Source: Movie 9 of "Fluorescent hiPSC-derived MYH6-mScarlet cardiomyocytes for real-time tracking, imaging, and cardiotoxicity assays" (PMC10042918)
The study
The authors use CRISPR-Cas9 to insert the red fluorescent protein mScarlet at the MYH6 (cardiac alpha myosin heavy chain) gene of human induced pluripotent stem cells, differentiate them into cardiomyocytes, and test the cells as a live imaging tool for differentiation, biomaterials and drug toxicity.

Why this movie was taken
It is the vehicle control (DMSO, no drug) for a set of time-lapse movies of reporter cardiomyocytes given doxorubicin, sunitinib, sorafenib, amiodarone or astemizole. Single panel, labelled "Control". Red is mScarlet, with a 2A peptide placed between it and MYH6; it marks cardiomyocytes, so cells that do not express MYH6 should not be seen. Cells are from line D103-4, probably in flat (2D) culture, kept at 37 °C and 5% CO2 in an automated imaging incubator. The printed clock runs from 0 to 120 hours; the frame interval is not stated. No scale bar is visible in the frames shown.

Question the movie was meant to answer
How do the shape, position and red fluorescence of reporter cardiomyocytes behave over 120 hours without drug?

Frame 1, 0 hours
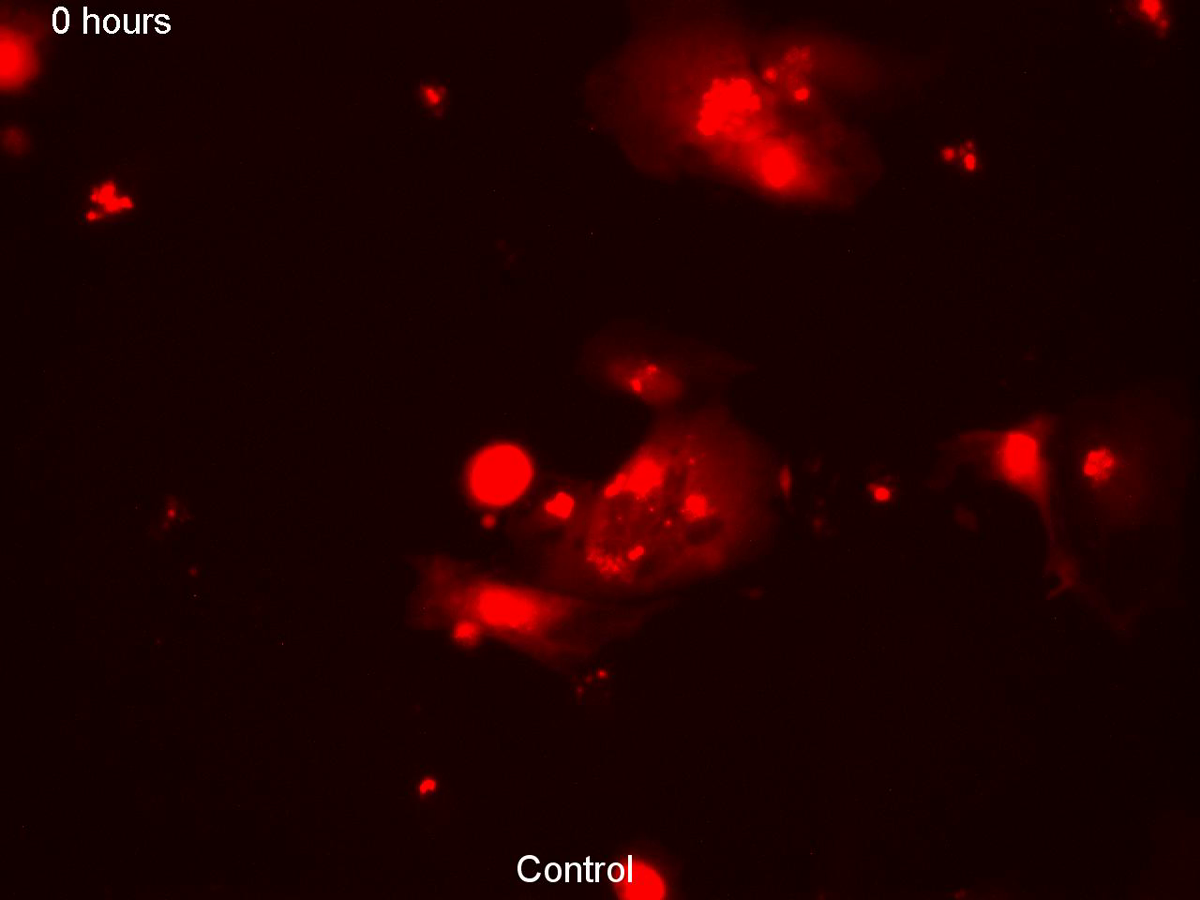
The cells here are human iPSC-derived cardiomyocytes, which contract by sliding myosin along actin in sarcomeres. Each time they translate alpha myosin heavy chain from the tagged MYH6 gene, the 2A peptide should release mScarlet as a separate protein. The reporter therefore fills the cell body and shows MYH6 expression and cell shape, not the sarcomeres themselves. This vehicle control asks how such cells hold their attachment, shape and reporter content over 120 hours without drug, the baseline for judging cardiotoxicity.

At the start the cardiomyocytes are sparse and varied. Several are spread thin, including a broad cell or small group at the centre, and others are elongated; one near the right side extends a long, tapering process, so it is anchored to the substrate. Cells lacking MYH6 could occupy the dark gaps unseen. A few intensely fluorescent spheres are probably rounded cells, either poorly attached or dying; their thickness alone would raise the signal. Bright clumps within spread cells may be mScarlet accumulating in lysosomes, since this protein tolerates acid fairly well, or engulfed remains of neighbours. Similar isolated clusters are probably debris from cells lost before filming, though some may sit in very dim cells. One frame cannot show beating or viability.

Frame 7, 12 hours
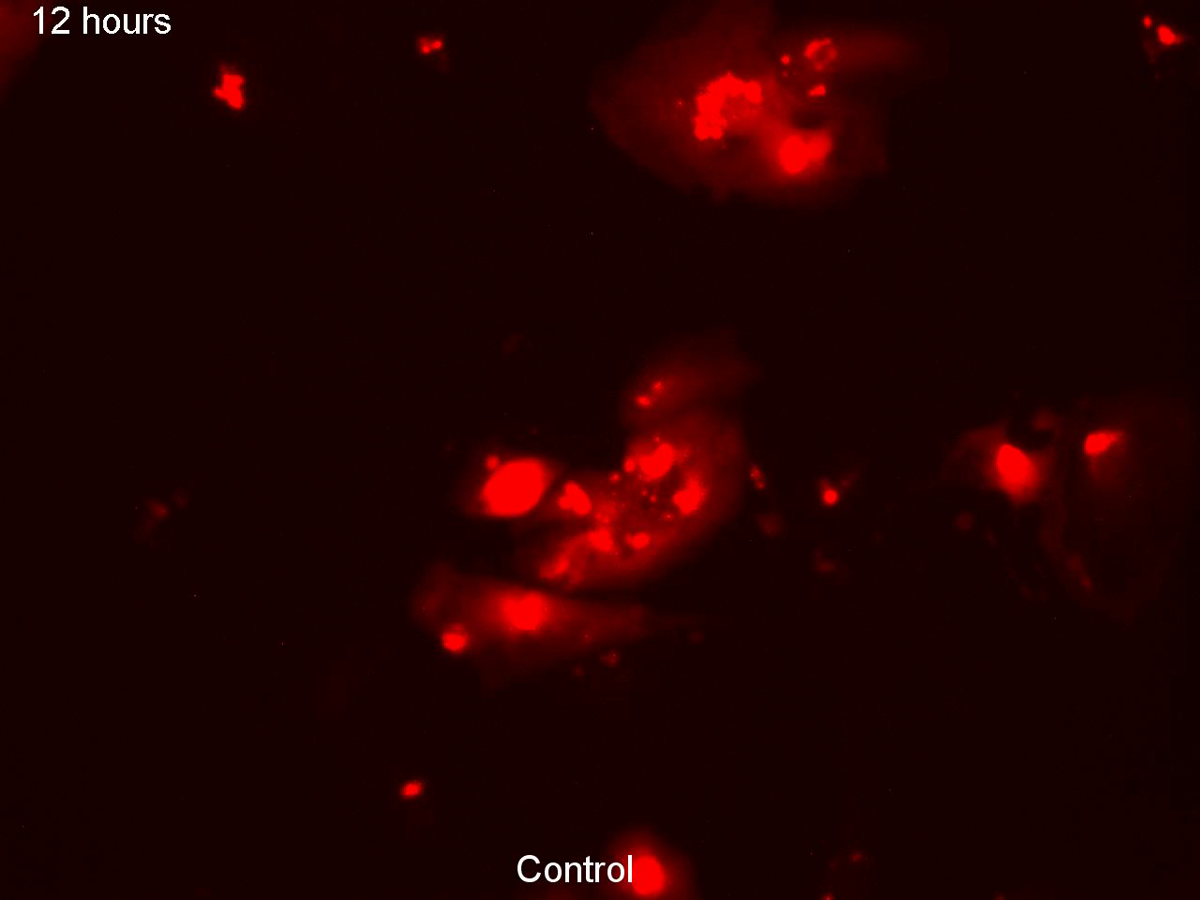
Without drug, the cardiomyocytes stay attached and keep their mScarlet, but they keep remodelling their adhesions. The central group draws in its outer margin: a brighter rim forms there by 4 hours, probably thickened cytoplasm or a fold, and by 12 hours the edge has withdrawn. Small fragments lie beyond it, perhaps torn retraction fibres, although one was already there at 0 hours. Actomyosin tension outpacing adhesion could explain the withdrawal. The elongated cell below does the opposite at first: it straightens and sends out a thin tail by 4 to 8 hours, then shortens it by 12. The long process of the cell near the right side fades as it retracts or thins.

The sphere beside the central group stays round through 8 hours, then elongates with a faint skirt by 12, so it is more likely a live cell than a dying one. Another bright sphere, at the field corner, slips out of view by 4 hours. The isolated clusters travel in different directions, one steadily over about two rounded-cell diameters in 12 hours. This argues against stage drift and weakens my debris reading: some are probably carried by motile cells with little or no reporter, perhaps non-myocytes that engulfed remains.

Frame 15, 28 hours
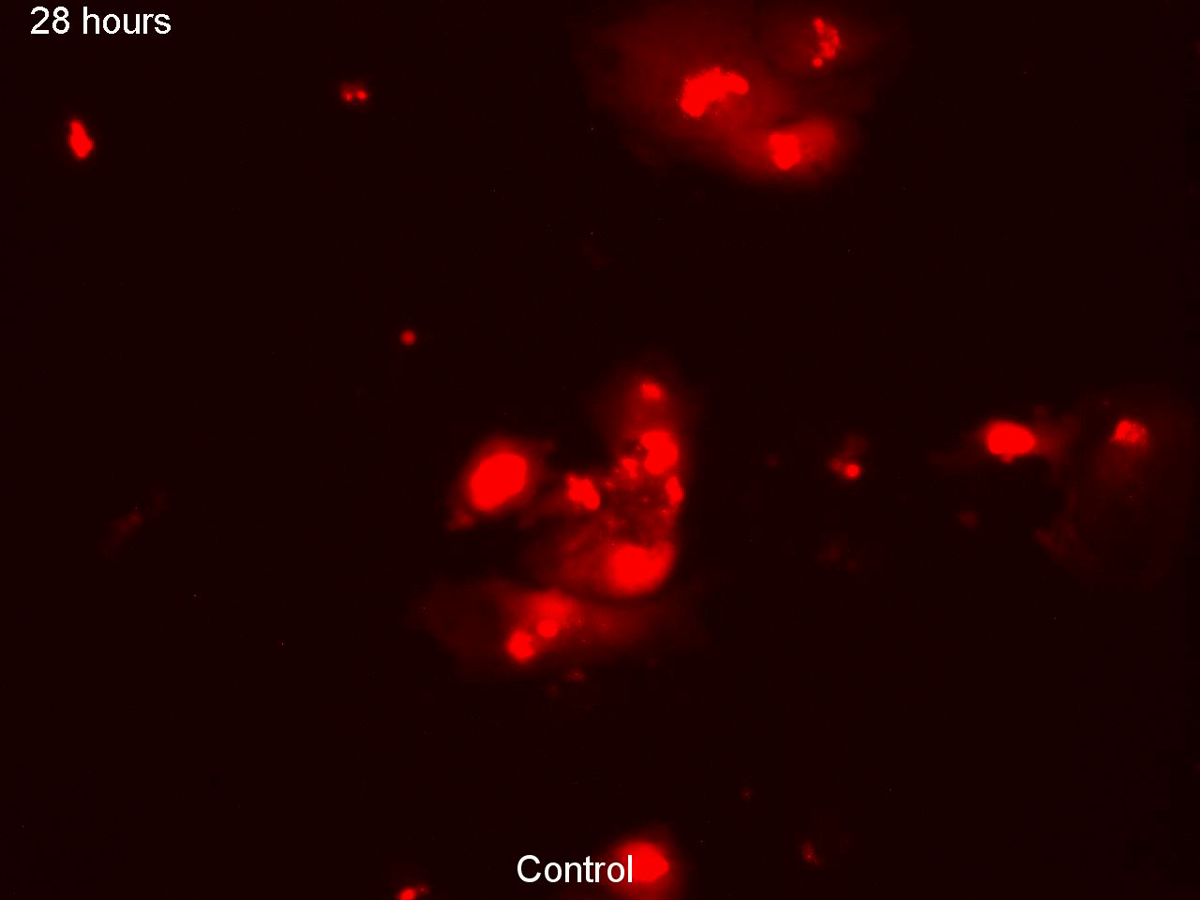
The central cardiomyocytes keep pulling inward without drug, so contraction still outpaces their adhesion. From 12 to 28 hours their bowed outer margin retracts into a steep edge, the upper lobe draws in, and mScarlet concentrates into a compact mass at the lower end, probably from thickening cytoplasm. Dark holes are present at 24 hours, and the lower one is gone at 28; these may be transient vacuoles or unlabelled cells excluding the reporter. The elongated cell below loses its thin tail by 28 hours and ends in a broader, blunter margin.

The bright neighbour is elongated at 16 hours, round again by 24 and oval by 28, so it shifts shape reversibly. The cell near the right side likewise extends pointed processes at 24 hours and largely loses them by 28.

Several isolated clusters linger, then travel quickly in different directions after 20 hours while the cardiomyocytes largely hold position. Such stop-and-go movement supports carriage by unlabelled motile cells, though those carriers remain unseen.

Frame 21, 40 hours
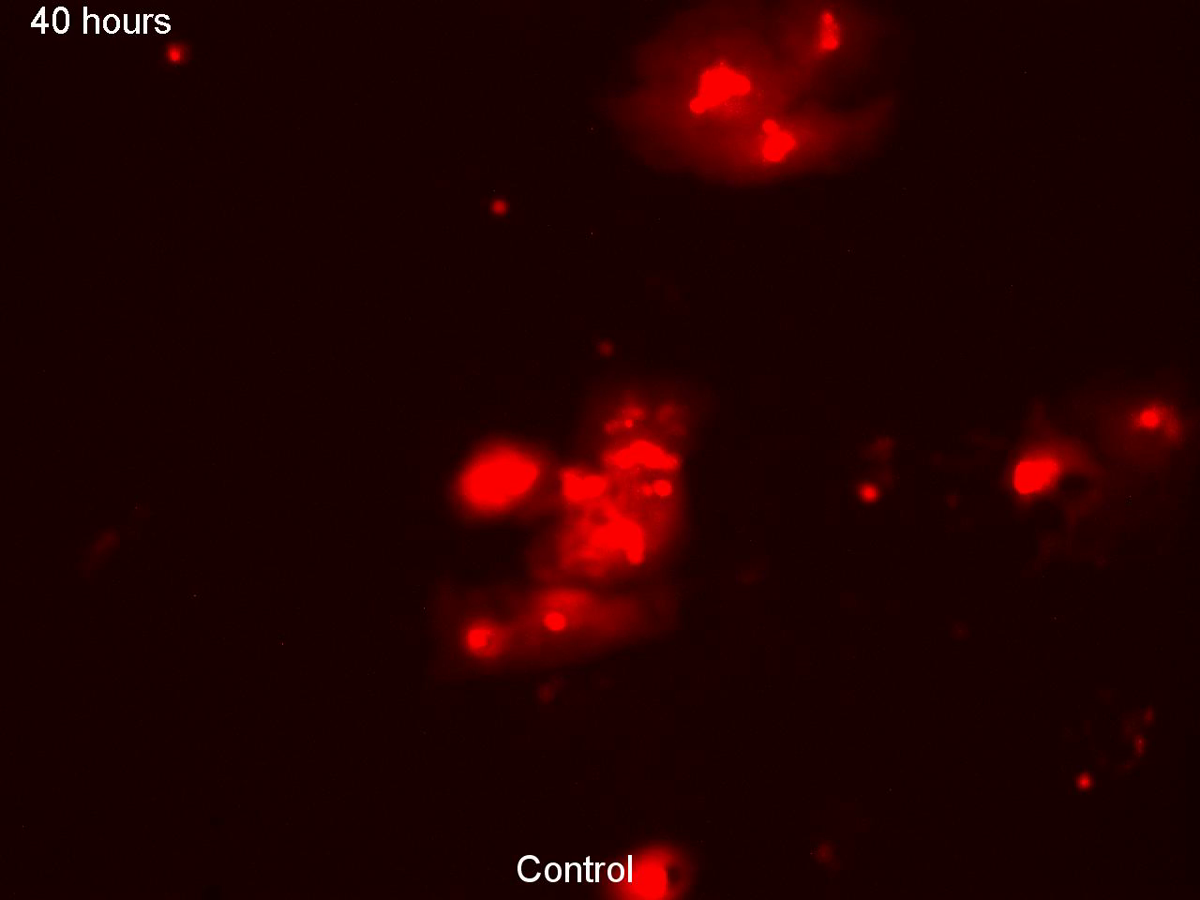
The central cardiomyocytes stop collapsing and rearrange within roughly the same footprint, so without drug tension and adhesion seem to be back near balance. The steep outer margin holds through 32 hours, then softens, although softer focus probably contributes, and the upper lobe broadens slightly. The smooth lower mass becomes ragged and patchy by 36 hours, which fits thickened cytoplasm redistributing better than progressive shrinkage toward death. The upper lobe's single bright spot gives way to several smaller ones, perhaps endolysosomal compartments dividing or moving apart; fragmentation of a dying cell is less likely but not excluded.

In the elongated cell below, one bright inclusion travels toward one end while the other stays nearly put, so these bodies probably move independently within the cytoplasm. The cell near the right side shifts toward its dimmer neighbour until 36 hours, then slides away along it by 40, so the approach is not lasting. The upper group extends a pointed process by 40 hours. A round dark hole opens beside the bright body of the lowest cell, either a vacuole or an unlabelled cell. Isolated clusters keep migrating: one leaves the field and another enters.

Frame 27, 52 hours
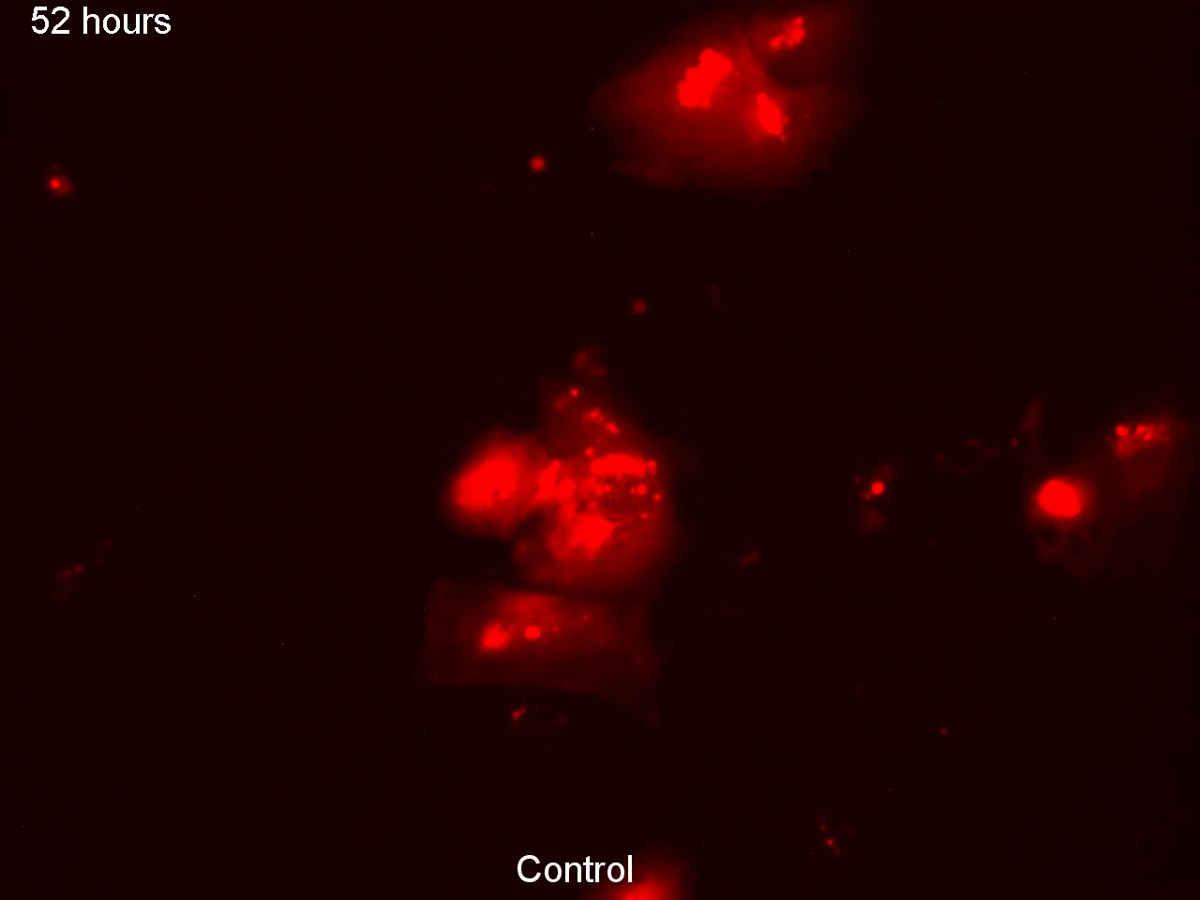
Without drug, several cardiomyocytes now gain ground on the substrate. The elongated cell below the central group widens from a strip into a thin, four-cornered sheet by 48 to 52 hours. Its corners project and its lower edge bows inward, as expected if strong adhesions pin the corners while actomyosin tension pulls the edge between them. The bright neighbour also loosens its outline and joins the central group in projection between 40 and 52 hours; whether junctions form cannot be seen. The group's upper lobe tapers outward, and a separate cluster on its tip at 48 hours stands just clear of it at 52.

Spreading is not universal: the cell near the right side extends short points at 44 hours, then becomes compact, and the upper group withdraws its pointed process. The lowest cell's bright body slips past the field edge after 44 hours, and only a dim part remains in view by 52.

Bright inclusions become finer in the upper lobe and in the right-hand cell's dim neighbour, probably endolysosomes dispersing or dividing, though sharper focus may contribute. In the spreading cell, the two main inclusions instead draw together. Since the cells hosting these bodies persist and some spread, death by fragmentation looks less likely.

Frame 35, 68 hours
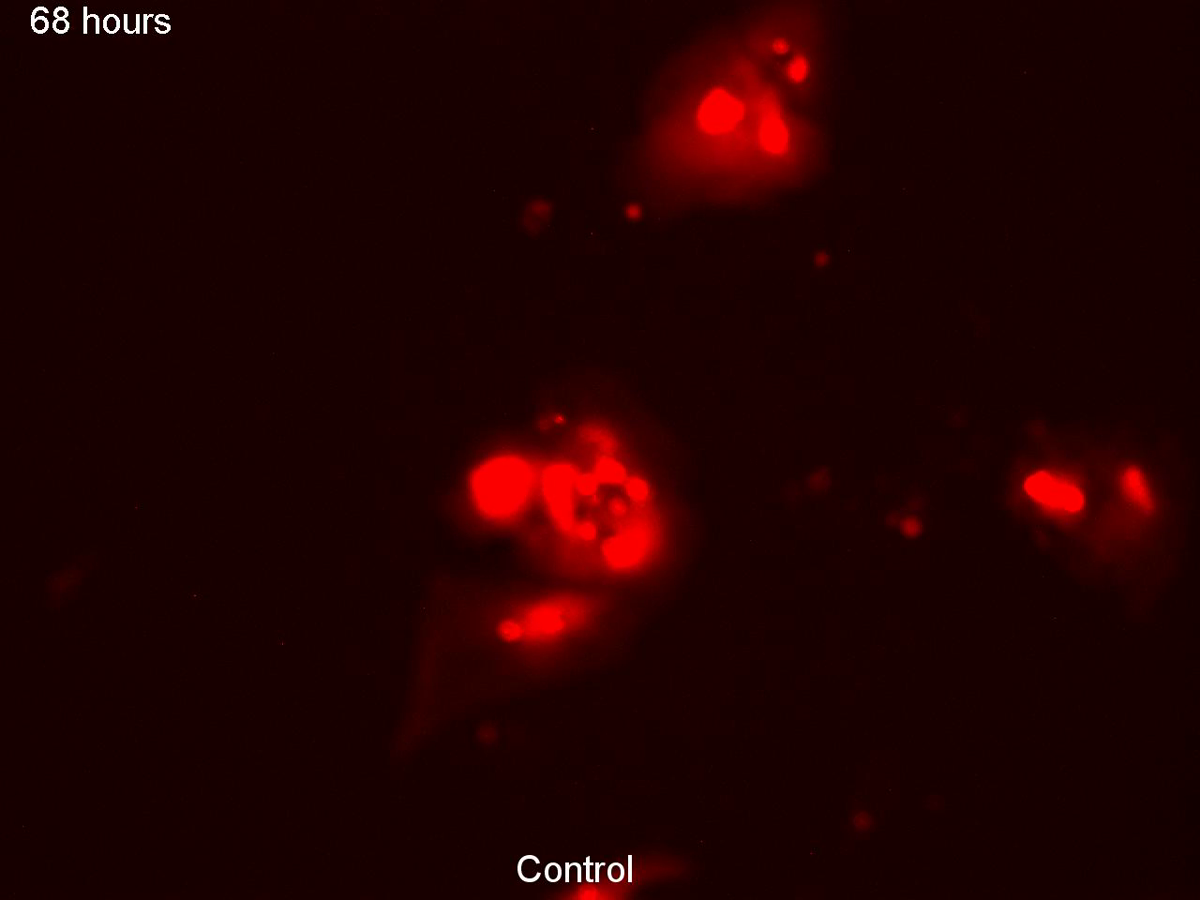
Tension and adhesion become uneven without drug. The sheet-like cardiomyocyte below the central group stays four-cornered to 56 hours, then its lower corner nearer the right-hand cells withdraws while the opposite one draws into a long point. By 68 hours its edge slants between them, as if one anchor failed and the other held under actomyosin pull. The upper group narrows, and the central group's bright neighbour rounds up again by 68, while the right-hand cell elongates into a two-lobed body, so contraction is not a shared response.

Central puncta coarsen by 60 hours into large bodies around dark holes, perhaps clustered or fused endolysosomes beside vacuoles. Isolated clusters blur too, so defocus probably contributes. In the sheet-like cell, the two main inclusions look merged at 56 hours but are distinct again by 68, so there they had overlapped rather than fused.

Two clusters between the central and upper groups travel fast until 60 hours, then slow. The cluster that left the upper lobe's tip also moves off as a free body by 56, as expected if a separate motile cell carries it.

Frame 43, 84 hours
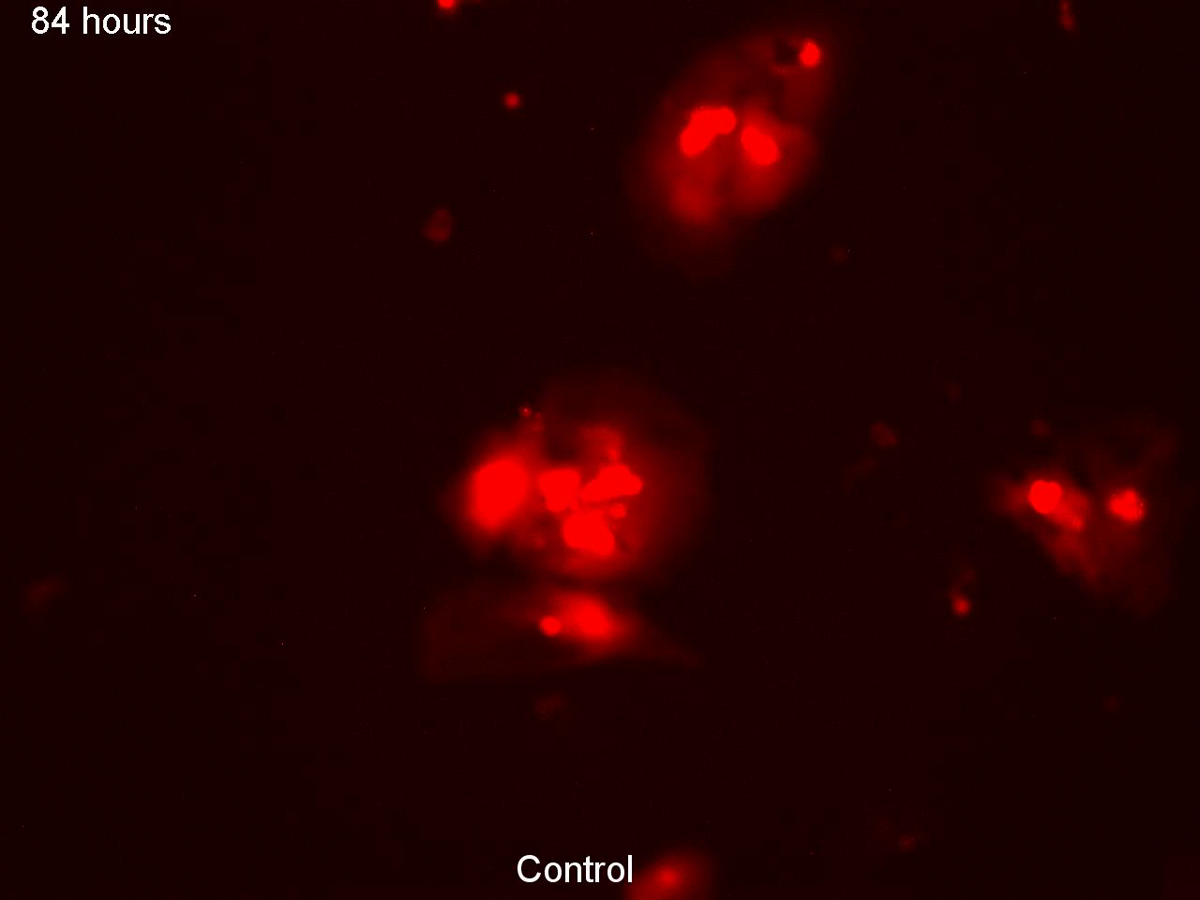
Without drug, the cardiomyocytes shift back toward spreading, so the earlier contraction was reversible. From 72 hours, a thin margin becomes clearer and wider around the central group's outer side. This is probably a lamella pushed out by actin assembly, though more mScarlet entering an existing one could contribute. The upper group extends toward the central group, the bright neighbour loosens from its sphere, and the right-hand cells show broader thin cytoplasm. A dim part of the lowest cell moves back into view.

The sheet-like cell keeps its long lower point through 76 hours, shortens it by 80, and loses it by 84. A thin process already projects on the opposite side at 80 and becomes a clear point by 84, so new attachment and release of the old anchor overlap; tension was probably redirected between them.

In the right-hand cell's neighbour, the inclusion resolves into scattered puncta at 72 to 76 hours, then looks compact again. Central puncta likewise gather into a few large masses. Focus is sharpest at 72 to 76 hours and softer by 84, so reversible endolysosome clustering, exaggerated by blur, fits better than fusion.

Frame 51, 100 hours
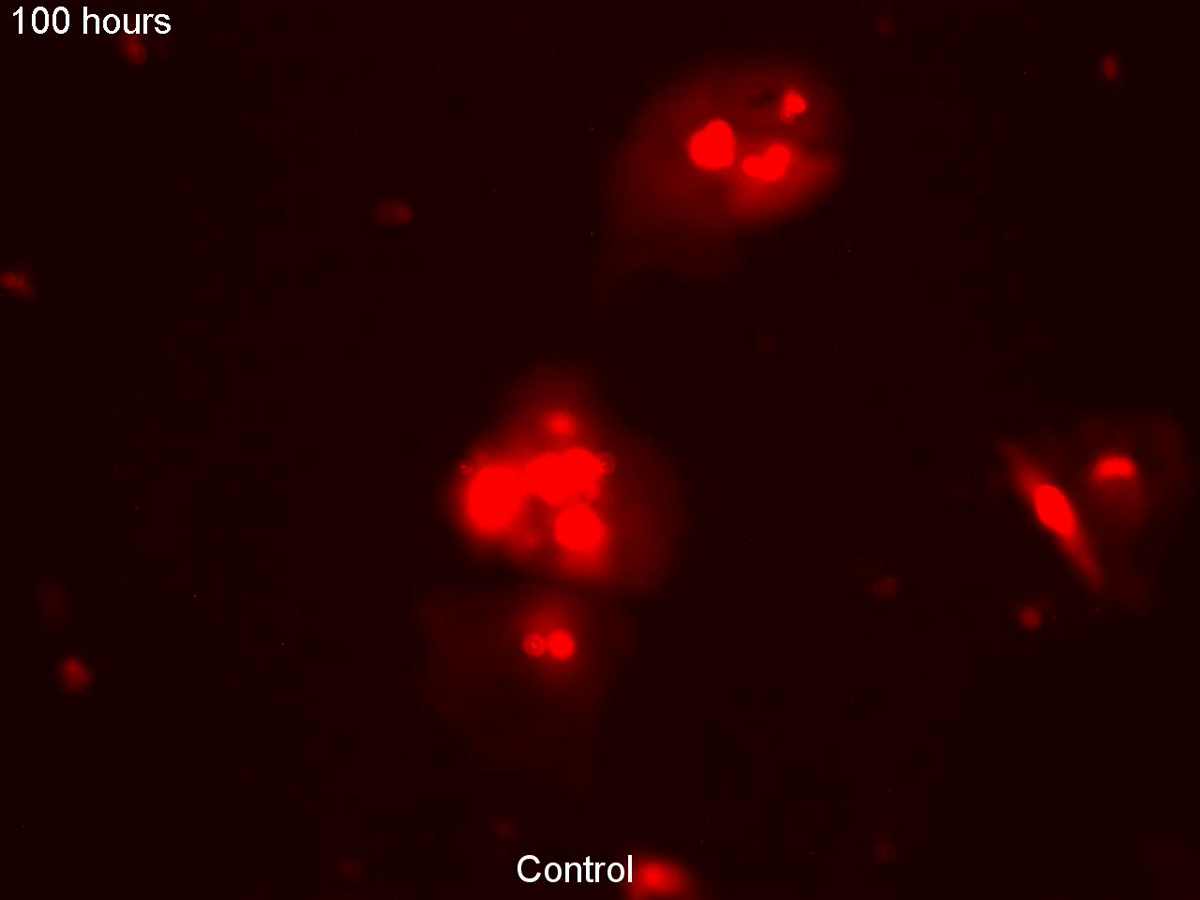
Without drug, the cardiomyocytes keep trading one set of attachments for another. The right-hand cell lengthens from 88 hours, is a tapered spindle by 92 to 96 and is most slender at 100, with mScarlet concentrated in its middle. This suggests adhesion and actomyosin tension aligning along one axis, while its dim neighbour stays thinly spread. The sheet-like cell loses its point by 88 hours and broadens. It draws out an opposite point by 96, loses it by 100 and extends downward, dimming at its margins as its cytoplasm probably thins.

The central group gives up much of the upper outer lamella it gained earlier and narrows to a peak, though its lower outer corner stays spread. The upper group instead widens, with a faint skirt toward the central group.

Inclusions in both groups gather into rounder masses, supporting endolysosome clustering, although saturated signal hides whether they fuse. In the sheet-like cell, two inclusions close up; one looks ring-like from 92 hours with a bright centre. A nearby isolated cluster looks ring-like at 96 hours too, so defocus explains this better than a vesicle with a dim core.

